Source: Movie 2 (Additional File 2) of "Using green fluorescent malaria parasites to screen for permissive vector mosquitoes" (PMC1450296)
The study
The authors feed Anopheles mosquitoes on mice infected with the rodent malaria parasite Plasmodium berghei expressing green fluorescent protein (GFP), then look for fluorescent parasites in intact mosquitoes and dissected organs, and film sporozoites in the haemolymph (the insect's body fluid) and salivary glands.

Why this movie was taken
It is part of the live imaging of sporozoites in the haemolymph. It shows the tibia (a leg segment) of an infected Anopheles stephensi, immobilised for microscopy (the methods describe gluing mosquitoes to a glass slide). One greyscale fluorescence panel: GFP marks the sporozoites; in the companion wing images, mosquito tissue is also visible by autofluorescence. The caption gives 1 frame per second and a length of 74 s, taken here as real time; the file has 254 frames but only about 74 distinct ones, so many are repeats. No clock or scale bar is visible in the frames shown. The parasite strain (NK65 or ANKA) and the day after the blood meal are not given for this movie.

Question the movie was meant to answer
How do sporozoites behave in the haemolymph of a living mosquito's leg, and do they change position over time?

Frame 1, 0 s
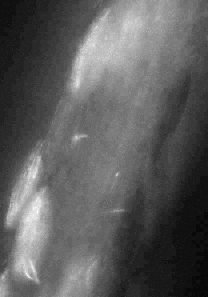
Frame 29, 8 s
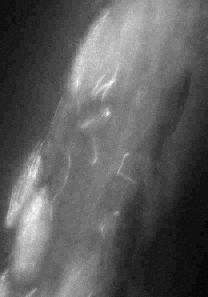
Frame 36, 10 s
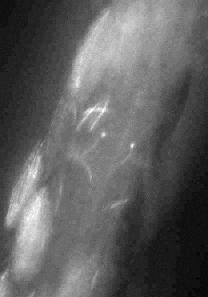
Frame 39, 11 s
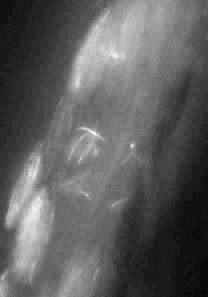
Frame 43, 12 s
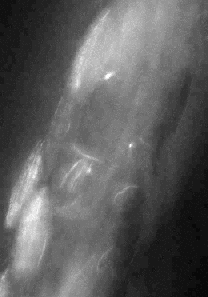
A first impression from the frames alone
More sporozoites pass down the scale side than come back along the other side. Seen: most sheets show several sharp sporozoites in the scale-side stream (for example 8-14, 42-53 and 59-67 s) but only one to three in the return stream. The scale-side stream also moves more of the time. Reasoning: if the two streams form one circuit and fluid volume is conserved, a slower return channel should be wider, but its parasite concentration should match. A lower concentration there would mean parasites are lost or held up beyond the field. Inference: the leg segments past the turn could be a sink that removes sporozoites from the pool able to reach the salivary glands. Alternatives: return parasites could be deeper, out of focus or hidden under the dark tissue, the inflow could be a transient pulse, or the two streams may not form a closed loop.

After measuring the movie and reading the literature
Uneven parasite streams in a mosquito leg
In one mosquito leg, roughly three to seven times more visible malaria parasites moved down one side than up the other, mainly because the upward stream was about three times slower and, after 25 seconds, also emptier, but this short film cannot tell whether the leg keeps any parasites.

The decisive tests come first: whether parasites are lost beyond this field needs depth-resolved counts, beads, a view past the turn and a longer film. None can be run here, so the leg-as-sink idea stays undecided.

What is seen, in one tibia of one mosquito over 74 s, is two lanes of sporozoites with opposite net motion. The authors say parasites float 'in both directions' and mark both in Figure 2C. A septum dividing insect legs into two sinuses is known.

The imbalance is real in the image. About 19-23 implied crossings go down the scale side against 2.4-6.3 up the far side, or about 25 against 6 by unblinded eye. Drift and repeated frames do not cause it.

Speed is the larger part. The scale side nets 15 px/s and the far side 4.8; the ratio is 3.1-3.4 under six settings. Far-lane net transport comes wholly from 17 kicks. Between them parasites crept forward in the first 25 s and drifted back in 6 of 7 later segments.

Number also differs, but not throughout. In 12 sampled frames I counted about 52 scale-side and 25 far-side parasites: 19 v 14 in the first four frames, 33 v 11 in the last eight. Automatic counts are equal in the first 25 s and 4.2 v 2.2 afterwards. Far-side objects are dimmer. Dimming the scale side to match brings the whole-clip ratio near 1 (0.95-1.30), but the late ratio stays at 1.6-2.1, and milder dimming leaves 1.7-2.6, with intervals above 1. The counter also merges touching scale-side parasites. So dimness and speed do not explain everything, contrary to my first reading; yet the split was post hoc and few parasites are involved.

This late deficit does not show loss. The far lane needs about 42 s to cross the window, so the film covers under two transits, with clumped input. Hidden or deeper parasites, a lag between lanes, hold-up in view and the glued preparation all remain possible. Early near-equality argues against a constant sink. Retention has some plausibility: leg haemocytes are phagocytic, haemocytes near the heart engulf sporozoites, and parasites lodge in a wing vein. None of this was observed in the leg.

What is left as new is small: a measured imbalance and stepwise flow in one leg. Beads imaged in depth in the same leg would separate loss from delay.

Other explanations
1) Sporozoites retained beyond the turn (leg as sink), about 10%. For: lower late far-lane density that survives brightness matching; lodged parasites in a wing vein; phagocytic haemocytes in legs (PMC3660217). Against: lane numbers equal or nearly so in the first 20-25 s; no capture seen; the junction of the lanes is out of field.

2) Optical loss alone, about 10%. For: count ratio slides from 1.1 to 10 with threshold. Against: speeds do not depend on counting dim objects, and the late deficit persists after matching. Parasites wholly out of focus or hidden cannot be tested.

3) Transient input, part of the best explanation. For: clumps and a near-empty gap at about 24-28 s. Against: scale-side density itself did not change much between halves (3.72, 4.20); the lag between lanes is unknown.

4) Hold-up within the far lane. For: a cluster oscillates at the top right at about 26-62 s. Shows delay, not removal.

5) Preparation effect of ice anaesthesia and glue (Methods): not excluded.

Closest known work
PMC4094452 (opened), nearest: insect legs have a longitudinal septum making two sinuses joined distally, with countercurrent flow of mostly unknown drive. Same: two opposed lanes. Differs: its data are cricket ovipositor, no parasites, no comparison of particle numbers in mosquito legs.

PMC1450296 (opened): the same movie, bidirectional passive flow; no imbalance measured.

PMC3660217 (opened): Anopheles gambiae legs hold on average 15-38 haemocytes, highly phagocytic; no sporozoite loss in legs shown in the passages read.

PMC3510235 (opened): P. berghei sporozoites engulfed by haemocytes around the heart; a loss site, but not the leg.

PMC2944847 (opened): mosquito haemolymph propulsion and slow extracardiac flow; not legs.

PMC1905829 (tried, not in the collection; title only): rapid sporozoite destruction in the haemocoel. Unread.

Left as new: only the measured imbalance and stepwise far-lane flow in this tibia.

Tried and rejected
Drift, repeated frames and saturation as causes. Plain thresholding as a fair count: threshold-dependent. Negative-residual control: clean in the far lane from threshold 6, uninformative in the crowded scale lane. My own earlier claim that density does not differ: withdrawn after the eye count and interval checks. Backward drift throughout: withdrawn, present only after 25 s. Kick synchrony with scale-side speed: correlation 0.14; 11.4 v 16.1 px/s, p=0.054, not established. Wing movie as control: no return lane. Volume-conservation argument: unusable without lane depths.

